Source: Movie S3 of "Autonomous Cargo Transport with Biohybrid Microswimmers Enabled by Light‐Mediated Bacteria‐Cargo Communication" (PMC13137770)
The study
The authors engineer E. coli MG1655 carrying a merR-lux reporter, designed to emit bioluminescence when mercury ions (Hg2+) are present, and mix them with lipid vesicles (SUVs, about 160 nm) coated with the blue light-responsive membrane-binding protein BcLOV4 (BcSUVs). They test whether light can serve as a signal between bacteria and cargo.

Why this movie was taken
It belongs to a set of three on changing Hg2+. Bacteria were never given Hg2+, kept in 1 µM Hg2+, or pretreated with 1 µM Hg2+ for 3 h and then washed into Hg2+-free buffer; BcSUVs were then added. Which of the three conditions this file shows is not stated. Green: mCherry expressed by the bacteria. Red: DiD dye in the vesicle membranes. Single-panel confocal view, 63× water objective, one image every 5 min; printed clock 00h00m to 08h00m. Scale bar 10 µm.

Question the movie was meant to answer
Where are the vesicles relative to the bacteria over time, and does this change under the given Hg2+ condition?

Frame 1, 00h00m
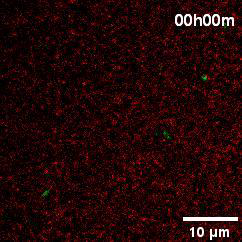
The vesicles are still dispersed through the fluid and the bacteria carry no obvious cargo: DiD forms a faint, grainy haze with no rim or cluster at the few mCherry-positive bacteria, which are about 1-2 µm across in this plane. Single 160 nm vesicles lie below the resolution limit and diffuse fast, so this sparse signal cannot exclude a few attached ones.

The system is a sender and a receiver. In mer systems generally, MerR holds its promoter silent until Hg2+ binds, then activates transcription. Here that promoter drives lux, so the bacteria should make luciferase and its aldehyde substrate and emit blue-green light, using oxygen and reduced flavin. On the vesicles, BcLOV4's flavin-bound LOV domain absorbs blue light; in other work this exposes a membrane-binding region that favours anionic lipids, and the protein reverts in darkness. Bacterial light could therefore make nearby vesicles stick to the emitting cell, probably only while emission outpaces reversion.

The experiment tests whether vesicle attachment follows mercury exposure. mCherry locates bacteria but does not report lux activity, and luminescence is not shown. Low initial attachment fits unexposed cells, but also exposed or pretreated cells whose vesicles have had no time to bind, so the condition remains open.

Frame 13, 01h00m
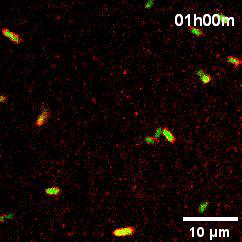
The vesicles become cargo on the bacteria almost at once. By 5 min DiD already rims settled cells that showed none at 0 h, and it is near its maximum by 10-15 min while the vesicle haze between cells falls by about half. The loading then persists to 1 h, but unevenly: some cells have thick DiD coats or caps at a pole and others almost none. Other cells come and go between frames, several of them DiD-rimmed rods with hardly any mCherry, so coated cells are probably still moving or drifting through the plane.

Concentrated vesicle membrane is also present early: a DiD body at least 5 by 3 µm, almost without mCherry, enters at a corner at 35 min and is gone 5 min later, probably a vesicle aggregate.

Such speed suggests the bacteria already held luciferase when the vesicles arrived, with their light switching BcLOV4 into its membrane-binding state. That favours mercury-exposed or pretreated cells, though leaky lux, stray blue light or dark binding could contribute. A rim cannot distinguish docked vesicles from DiD transferred into the envelope.

mCherry rises two- to threefold in the settled cells between 5 min and 1 h while their DiD stays level, and free cells brighten too, so mCherry is probably accumulating or maturing. Focus may explain only the dim first frame.

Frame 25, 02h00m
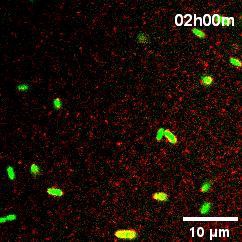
The bacteria keep most of their cargo, but some settled cells lose part of it. The lower-left rod and the cell at the right edge carry about a quarter to a third less DiD around 2 h than around 1 h, most of the decline coming early in the hour. The coated cell of the touching pair and the small upper-right cell flicker but change little overall, and the large rod at the bottom holds as much as before or more. Settled cells keep brightening in mCherry meanwhile, so they have not simply left focus.

Fading lux output would produce such shedding, as would bleaching of DiD. BcLOV4 itself reverts within seconds in darkness (half-time 18.5 s, PMC10793642) and leaves membranes within about a minute (PMC9308134). Coats lasting for hours therefore imply continuing light, or an attachment that no longer depends on it. The abrupt rises in haze late in the hour are weak evidence of release, because the mCherry background rises too, suggesting an imaging change.

Exchange continues: a heavily coated rod visits the central group at 1 h 30 min, one group member leaves, and newcomers at 2 h range from nearly bare to loaded. In the remaining pair, one cell keeps a rim while its touching neighbour has almost none. Shared light alone therefore probably does not decide loading; surface properties or each cell's own emission may matter.

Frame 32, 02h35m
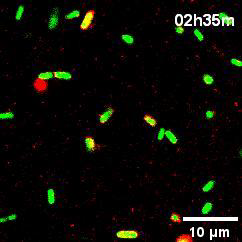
The settled bacteria are losing vesicles, while passing cells keep the population mixed. Since 2 h 5 min, when the haze was similarly low, DiD on the pair's coated cell has fallen by more than half, and on the lower-left rod and the right-edge cell by about 40-50%. The small upper-right cell loses about 40% and the large bottom rod only about 15%, while mCherry in these cells stays steady, so defocus does not explain it. The lower-left rod pivots as if tethered at one end and now looks almost bare. Newcomers with thick coats show that imaging alone does not explain bare neighbours. Partial unbinding fits falling lux output, though bleaching or differing vesicle supply remains possible.

Large vesicle aggregates come through. An irregular body about 6.5 by 4 µm, rich in both DiD and mCherry, lies among the free cells at 2 h 15 min and a similar one at the top edge 5 min later. A DiD body about 2.5 µm across with almost no mCherry follows at 2 h 25 min, and another now lies beside two end-to-end cells. BcLOV4-coated beads also aggregate under chemical light (PMC10793642). The mixed bodies may hold bacteria, but contact does not prove attachment.

The haze at 2 h vanished within 5 min, so it was not vesicle release.

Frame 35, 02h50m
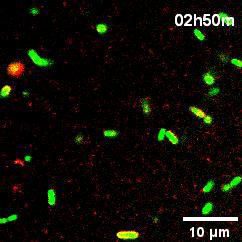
The settled bacteria show no clear net loss of cargo over this interval. The cell in the touching pair that looked almost bare at 2 h 35 min has a patchy DiD rim again while its neighbour stays nearly bare, and the large bottom rod still has its coat after a brief thinning at 2 h 45 min, when several fixed cells also dimmed in mCherry, as a focus shift would cause. The pair cell's DiD is now close to its 2 h 25 min level but still below that of 2 h, so part of its loss was real and the lowest readings were exaggerated by imaging. The higher background now may in turn exaggerate the recovery, and some rebinding is possible.

The free population keeps turning over: many passing cells carry little DiD, yet a well-coated rod has arrived near the pair. Some vesicles thus remain bound, but these snapshots cannot say whether lux output is falling.

The large DiD body was gone from beside the end-to-end cells within 5 min, so that contact was either brief or the group drifted away together. A similar body, about 3 µm across, now contains mCherry signal, probably a bacterium embedded in or overlapping a vesicle aggregate.

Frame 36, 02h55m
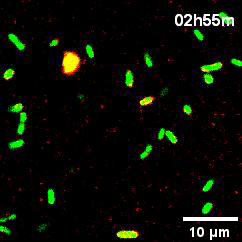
The bacteria are still carrying vesicles unevenly, with no clear net gain or loss. The patchy DiD rim that returned to the touching pair at 2 h 50 min has shrunk to a trace at one pole as the background haze fell again, so that coat follows imaging conditions, and my suggestion of rebinding is weakened. The large bottom rod stays loaded, so its cargo is more stable or simply denser. Newcomers span the range again: one rod near the centre is well coated, others carry DiD mainly at their poles, and an end-to-end pair and most of a cluster at left are almost bare.

A mixed body of about 3 by 4 µm now lies among the free cells, intense in both DiD and mCherry. It may be the earlier body, drifted and better focused, or another one. It is probably a vesicle aggregate holding one or more bacteria, as light-driven BcLOV4 clustering could produce. However, no rods are resolved inside, so spectral bleed-through or cell debris remains possible.

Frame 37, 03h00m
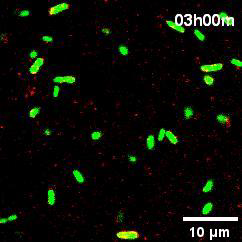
The settled bacteria keep roughly the cargo they had, so vesicle binding shows no net change over these 5 min. The large bottom rod still wears its DiD coat. The touching pair's thin rim is slightly clearer again as the haze rises a little, which supports my reading that it follows imaging conditions. The lower-left rod and the two settled cells at lower right stay almost bare.

The free population has largely turned over. The mixed body is gone, so it was not anchored here; it probably drifted away or out of the plane, since nothing shows it breaking up. Most arrivals carry thin or polar DiD, but one rod near the top is better coated, and a cell at right has a DiD clump at one pole, probably several clustered vesicles. Loose DiD clumps without mCherry show that some vesicles remain unattached. Fewer thickly coated arrivals would fit weaker lux output, but one frame of different cells cannot establish it.

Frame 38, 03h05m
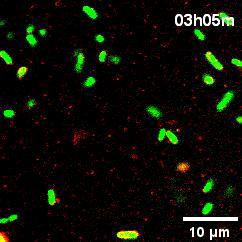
The settled bacteria again keep roughly the cargo they had. The large bottom rod stays coated, the small cell at upper right keeps its patchy DiD, and the touching pair has only traces. Stable differences between fixed cells suggest that retention varies from cell to cell, though lux output itself is unseen.

The lower-left rod has gained a compact DiD clump against its flank, under 1 µm across. This is probably a small vesicle cluster that has docked or is passing, so a nearly bare cell still meets cargo. Above the small upper-right cell, a long rod now lies diagonally with one end almost where the previous rod's end was, so it may have pivoted on a tether, or been replaced.

Most new arrivals carry thin or polar DiD, apart from one well-coated cell at left. Two mixed DiD and mCherry bodies have appeared, one cut off at the lower-left corner, besides a diffuse DiD patch without mCherry. Vesicle aggregates, some probably holding bacteria, are therefore still circulating.

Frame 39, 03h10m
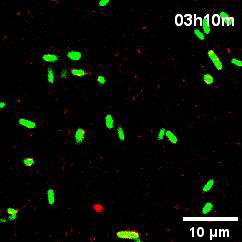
The settled bacteria still keep their cargo, with no clear net binding or release. The large bottom rod stays coated, though a nearly bare mCherry-positive cell may now touch its right end. The small upper-right cell keeps its patchy DiD, and the touching pair keeps only traces. The DiD clump beside the lower-left rod has gone while the rod stayed put, so that contact was passing or weak, and meeting a vesicle cluster did not lead to lasting loading.

The long rod above the small upper-right cell has turned slightly about its lower end and keeps DiD at the opposite pole. This favours one tethered, pivoting cell over replacement.

The free population at left has turned over, and most arrivals carry thin or polar DiD, with none thickly coated. That again fits weaker lux output without establishing it. Both mixed bodies have gone. A compact DiD body about 2 µm across, without mCherry, now lies above the bottom rod, probably a vesicle aggregate not bound to a visible cell.

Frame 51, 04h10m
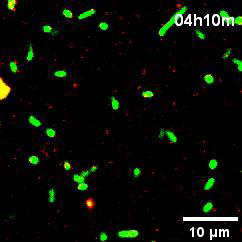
The bacteria are losing cargo overall, including the cell that held it longest. DiD on the large bottom rod falls by roughly 30% between 3 h 15 min and 3 h 50 min while its mCherry does not fall, so this part is not defocus. Several fixed cells are dim in mCherry at 4 h 10 min, so the rod's still weaker coat now, mainly a patch over its right half, is probably exaggerated. Most passing cells are bare or carry small patches too, although a strongly coated rod appears at the right edge at 4 h 5 min. Because passing cells have spent less time under the scan, dye bleaching explains their low loading less well than the fixed rod's loss. Falling lux output after mercury withdrawal, with BcLOV4 reverting and releasing membranes, fits but remains unproven.

The pivoting rod swings to near-horizontal by 3 h 20 min, stands up against the small upper-right cell at 3 h 35 min and is gone by 3 h 40 min, probably because its tether failed.

Aggregates still circulate and take both forms. DiD bodies with little mCherry include one about 5 by 3.5 µm at 3 h 45 min and two about 2-2.5 µm near the top at 4 h 5 min; intense DiD-mCherry bodies appear near the lower-left rod at 3 h 50 min and at the left edge now. Some vesicles may therefore stay clustered while few coat single cells.

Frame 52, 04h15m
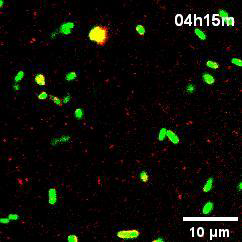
The large bottom rod still holds vesicles: DiD again outlines most of it, including the left half that looked bare at 4 h 10 min. Its mCherry neighbours at fixed sites, such as the touching pair and the lower-left rod, are fuller too, so returning focus probably explains most of this recovery, although some rebinding is possible. The rod still carries about a fifth less DiD than it did an hour earlier, so its slow loss over that hour stands.

Loading remains uneven. The touching pair, the lower-left rod and the two settled cells at lower right show only traces or almost no DiD. Most passing cells carry thin or polar DiD, but one newcomer at left overlaps it strongly. Falling lux output could still explain the low average, but this interval adds no clear release.

The long bacterium near the top and the lower-left cell group have left. A roughly 3.5 µm mixed body, DiD-rich on one side, now lies near the top; it may be the left-edge aggregate after drifting, or another one.

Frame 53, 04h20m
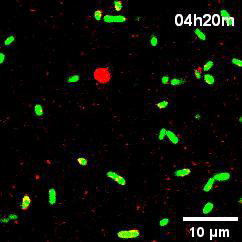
The settled bacteria show no clear net binding or release. The large bottom rod keeps its DiD, strongest over its right half, and the small upper-right cell keeps its patch, while the lower-left rod and the two settled cells at lower right stay almost bare. The touching pair's traces are fainter, but within their usual flicker.

Most free cells at left have turned over. Arrivals are mostly bare or carry polar DiD, though one near the lower-left rod is well coated and another beside the small upper-right cell bears a DiD clump. Some bacteria therefore still hold cargo, so any fall in lux output has not cleared it everywhere.

The mixed body has gone, and a rounder one about 3 µm across, rich in DiD without visible mCherry, lies nearby. It is probably a different vesicle aggregate, though the same one could have lost or turned away its bacteria. Such intense DiD without mCherry makes DiD bleed-through a less likely source of mCherry in the mixed bodies.

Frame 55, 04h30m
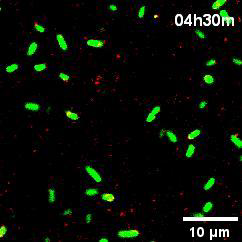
The bacteria show no secure net release of vesicles over these 10 min, although the population in view is lightly loaded. The large bottom rod is outlined with DiD at 4 h 25 min, then keeps it mainly at its right end. Several other fixed cells, including the lower-left rod and the left member of the touching pair, also dim in mCherry by 4 h 30 min, so defocus probably explains part of that thinning. The small upper-right cell keeps its patch, and the two settled cells at lower right remain almost bare.

Most free cells have turned over again. A heavily coated rod at left at 4 h 25 min is gone 5 min later, and the many arrivals there are bare or carry DiD mainly at a pole. Weak lux output could explain this, but so could exchange with cells that never bound many vesicles.

The round DiD aggregate leaves within 5 min; a diffuse mixed body briefly appears near the touching pair, then goes too. Aggregates therefore remain mobile, with no visible breakup.

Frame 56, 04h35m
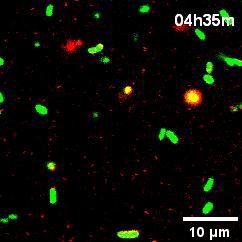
The settled bacteria show no clear net binding or release, while vesicle aggregates become more prominent among them. DiD again runs along most of the large bottom rod, so its thinning at 4 h 30 min was probably defocus. The touching pair's left member is also fuller in mCherry, yet both cells have almost no DiD rim, so their low loading is not simply poor focus. The small upper-right cell's patch is fainter, but one frame cannot show release.

Most free cells have left, and their replacements are bare or lightly coated. A round body about 3.5 µm across now lies between the touching pair and the small upper-right cell, with mCherry confined to its DiD-rich centre. It may be vesicles surrounding bacteria, but no rod is resolved, and bleed-through where DiD is brightest remains possible. Nearby DiD clumps without mCherry are probably aggregates drifting in; their sudden arrival argues against growth here.

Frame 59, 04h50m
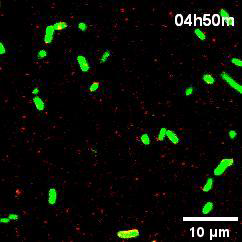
The settled bacteria show no net binding or release, while the vesicle aggregates that had gathered among them move on. The two bright mixed bodies are gone within 5 min and no large aggregate remains by 4 h 45 min; only a DiD clump about 1 µm across is left near the lower-left rod. They probably drifted out of the plane rather than dispersing onto cells, because no burst of coating follows. Background does rise briefly at 4 h 40 min, but in mCherry as well as DiD, so it does not show vesicle release.

The large bottom rod stays coated, and the small upper-right cell's DiD patch is back, so its earlier fading was not lasting release. The touching pair and lower-left rod have little or none.

Newcomers carry mostly polar DiD or almost none. At upper left, a rod with a DiD patch touches a nearly bare one, again suggesting that cell-specific emission or surface properties, not shared light alone, set loading. Low average loading remains compatible with weak lux output, without demonstrating it.

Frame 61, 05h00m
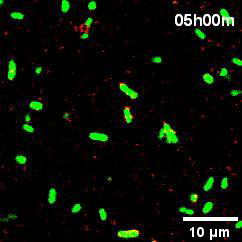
The settled bacteria again show no clear net binding or release. The large bottom rod stays coated, the small upper-right cell's weak DiD patch fades and partly returns, and the lower-left rod and two settled cells at lower right remain almost bare.

Most free cells leave within 5 min, and a more crowded group replaces them by 5 h. Many arrivals carry little DiD, but two rods near the centre have polar or patchy coats. A third rod now lies against or over the touching pair, with DiD at its outer pole and along its side. That cargo probably came with it, because the pair had only traces 5 min earlier.

Near the top, a ring-like DiD body about 2 µm across sits between two small mCherry-positive cells. It may be a vesicle cluster bridging them, a larger fused vesicle, or a coated cell without visible mCherry; contact alone does not prove light-driven binding. Persistent cargo beside bare cells still leaves the Hg2+ condition open.

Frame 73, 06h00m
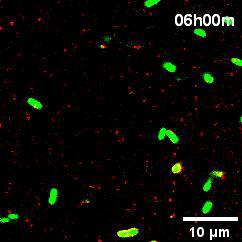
The settled bacteria still show no clear net binding or release. The large bottom rod keeps DiD along most of its length, and the small upper-right cell keeps its weak patch. The lower-left rod stays almost bare. The third rod left the touching pair within 5 min and the pair went back to traces, so that cargo did come with the visitor and was not passed on.

At left, a rod stays at one site for the hour while swinging through many orientations, at times foreshortened as if tilted. It is probably tethered at a pole, and it gains almost no DiD.

Free bacteria have thinned out since 5 h 50 min, so the current loading rests on few cells. DiD-rich bodies still come and go: almost pure DiD at lower right at 5 h 5 min and at left at 5 h 45 min, and mixed with mCherry at 5 h 30 min and 5 h 50 min. The last, about 4 by 3 µm, is followed nearby by a smaller, strongly DiD-positive bacterium or mixed body; the two may be unrelated. A cell with DiD at one pole now touches a bare settled cell at lower right. Clustered cargo beside bare cells would fit weak lux output, but does not settle the Hg2+ condition.

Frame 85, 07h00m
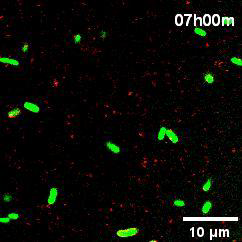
The most heavily loaded settled bacterium is losing cargo again, and contact with concentrated cargo still does not coat a bare cell. DiD on the large bottom rod falls by about a third over the hour while its mCherry stays level, so a slow release or bleaching, rather than defocus, explains the thinner outline. The small upper-right cell's patch is almost gone, a change still close to its usual flicker, and the other settled cells have little left to lose.

At 6 h 40 min a DiD-mCherry aggregate nearly 5 µm long lies against the upper settled cell at lower right. It is gone 5 min later and leaves that cell bare, as does the polar-loaded visitor seen there at 6 h. Vesicle encounter alone therefore probably does not limit loading; weak lux emission would fit, as would a poorly binding surface or vesicles already engaged with each other. Two bodies of almost pure DiD pass near the top at 6 h 5 min.

The rod at left still pivots at its site, nearly bare. Free bacteria surge at 6 h 20 min, including a long rod with beaded DiD, then thin out abruptly; most arrivals are lightly loaded.

Fixed cells neither lengthen nor divide visibly this hour, as expected in nutrient-poor buffer, where falling reducing power could also limit lux. The Hg2+ condition remains open.

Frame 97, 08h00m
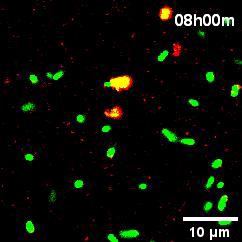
The bacteria end the movie mostly without cargo, and concentrated vesicle membrane lies mainly in aggregates. The large bottom rod keeps a thin DiD outline through 7 h 55 min, about a quarter weaker than at 7 h. Its faint traces at 8 h and at 7 h 20 min coincide with dim mCherry in the lower-left rod and other fixed cells, so defocus explains most of those two drops, and the outline returned after the first. The small upper-right cell has almost lost its patch, and the many free cells sharply in view are mostly nearly bare.

At 7 h 20 min and again at 8 h, the focal plane has probably moved into the fluid, so some earlier "surges" of free cells may have been changes of depth. The left member of the touching pair returns after 7 h 20 min, so its present absence need not be detachment. A DiD-rich group touching the pair at 7 h 25 min is gone 5 min later and leaves both cells bare.

Several DiD-mCherry bodies now circulate, one with a bacterium projecting from it, which strengthens the idea that aggregates hold cells. Rapid early loading followed by decline over hours best fits mercury pretreatment and withdrawal: lux proteins turn over with a half-life of about 1.8 h in one model (PMC5619816), so light could fade slowly while BcLOV4 reverts within seconds. Without luminescence, bleaching and cell exchange remain alternatives.

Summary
Engineered E. coli should act as senders: Hg2+ frees MerR to activate lux, and the resulting blue-green light should switch BcLOV4 on vesicles, the receivers, into a membrane-binding state that reverts in darkness. At 0 h vesicles form a dispersed DiD haze with no evident cargo on the few dim mCherry-positive cells. By 5-10 min DiD rims the settled bacteria and the haze falls by about half; at 1 h some cells have thick coats and others almost none. Most settled cells then lose DiD, mainly between 1 h and 3 h 30 min, while their mCherry rises and then holds steady. The large bottom rod loses it more slowly, keeping roughly a third of its 2 h level by 7 h 55 min. Free cells follow: about 60% are clearly loaded in the first hour, 25% in the third and 10-20% later. Focus flicker hides this slow trend over 5-10 min. DiD-rich aggregates appear from 35 min, large mixed DiD-mCherry bodies from 2 h 15 min. Neither luminescence nor BcLOV4 state was imaged, so light as the cause remains inferred.

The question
The movie shows where the vesicles are: dispersed at 0 h, on most bacteria from 5 min to about 1 h, then on a shrinking minority, at poles or in patches. By 8 h most cells are nearly bare and concentrated membrane lies in aggregates. The loss is real in settled cells matched for focus, and it also affects free cells scanned only briefly, so bleaching alone explains it poorly.

Whether Hg2+ drives this is not shown. The set's two other movies, whose conditions are also not labelled here, differ clearly. In one, cells stay without DiD coats and vesicles remain as haze for 8 h. In the other, about half the detectable cells are loaded from 2 to 5 h and about a quarter at 7 h, with display settings limiting exact comparison. Early loading then loss best fits pretreatment and withdrawal; sustained Hg2+ with fading lux is less likely, and a never-exposed sample least likely. Lux proteins last hours (half-life about 1.8 h in one model, PMC5619816) while BcLOV4 reverts in seconds (half-time 18.5 s, PMC10793642), so fading light, not reversion, would set the slow decline.

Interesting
1. Neighbours load differently: coated and bare cells touch at 2 h and 4 h 50 min, and the bottom rod outlasts other fixed cells by hours. Light should reach both neighbours, so envelope properties, vesicle encounter history or each cell's own emission may set loading. The difference is well supported, its cause is not. Image single-cell luminescence with DiD, and apply uniform blue light to lux-negative cells.

2. Mixed DiD-mCherry bodies, mostly 3-5 µm and once about 6.5 µm, recur, and at 8 h a bacterium projects from one. BcLOV4 clustering may crosslink vesicles and trap cells, diverting cargo from single bacteria. The bodies are clear; trapped cells are probable, since bleed-through or debris could add signal. Test with z-stacks, single-dye controls and light-insensitive BcLOV4.

3. Contact does not ensure transfer: an aggregate touches a settled cell at 6 h 40 min and leaves it bare 5 min later, as do loaded visitors to the touching pair at 5 h and 7 h 25 min. Weak light or vesicles already bound to each other could explain it. Confidence is moderate, with few events and no depth information. Test with fast 3D imaging and blue-light pulses during contact.

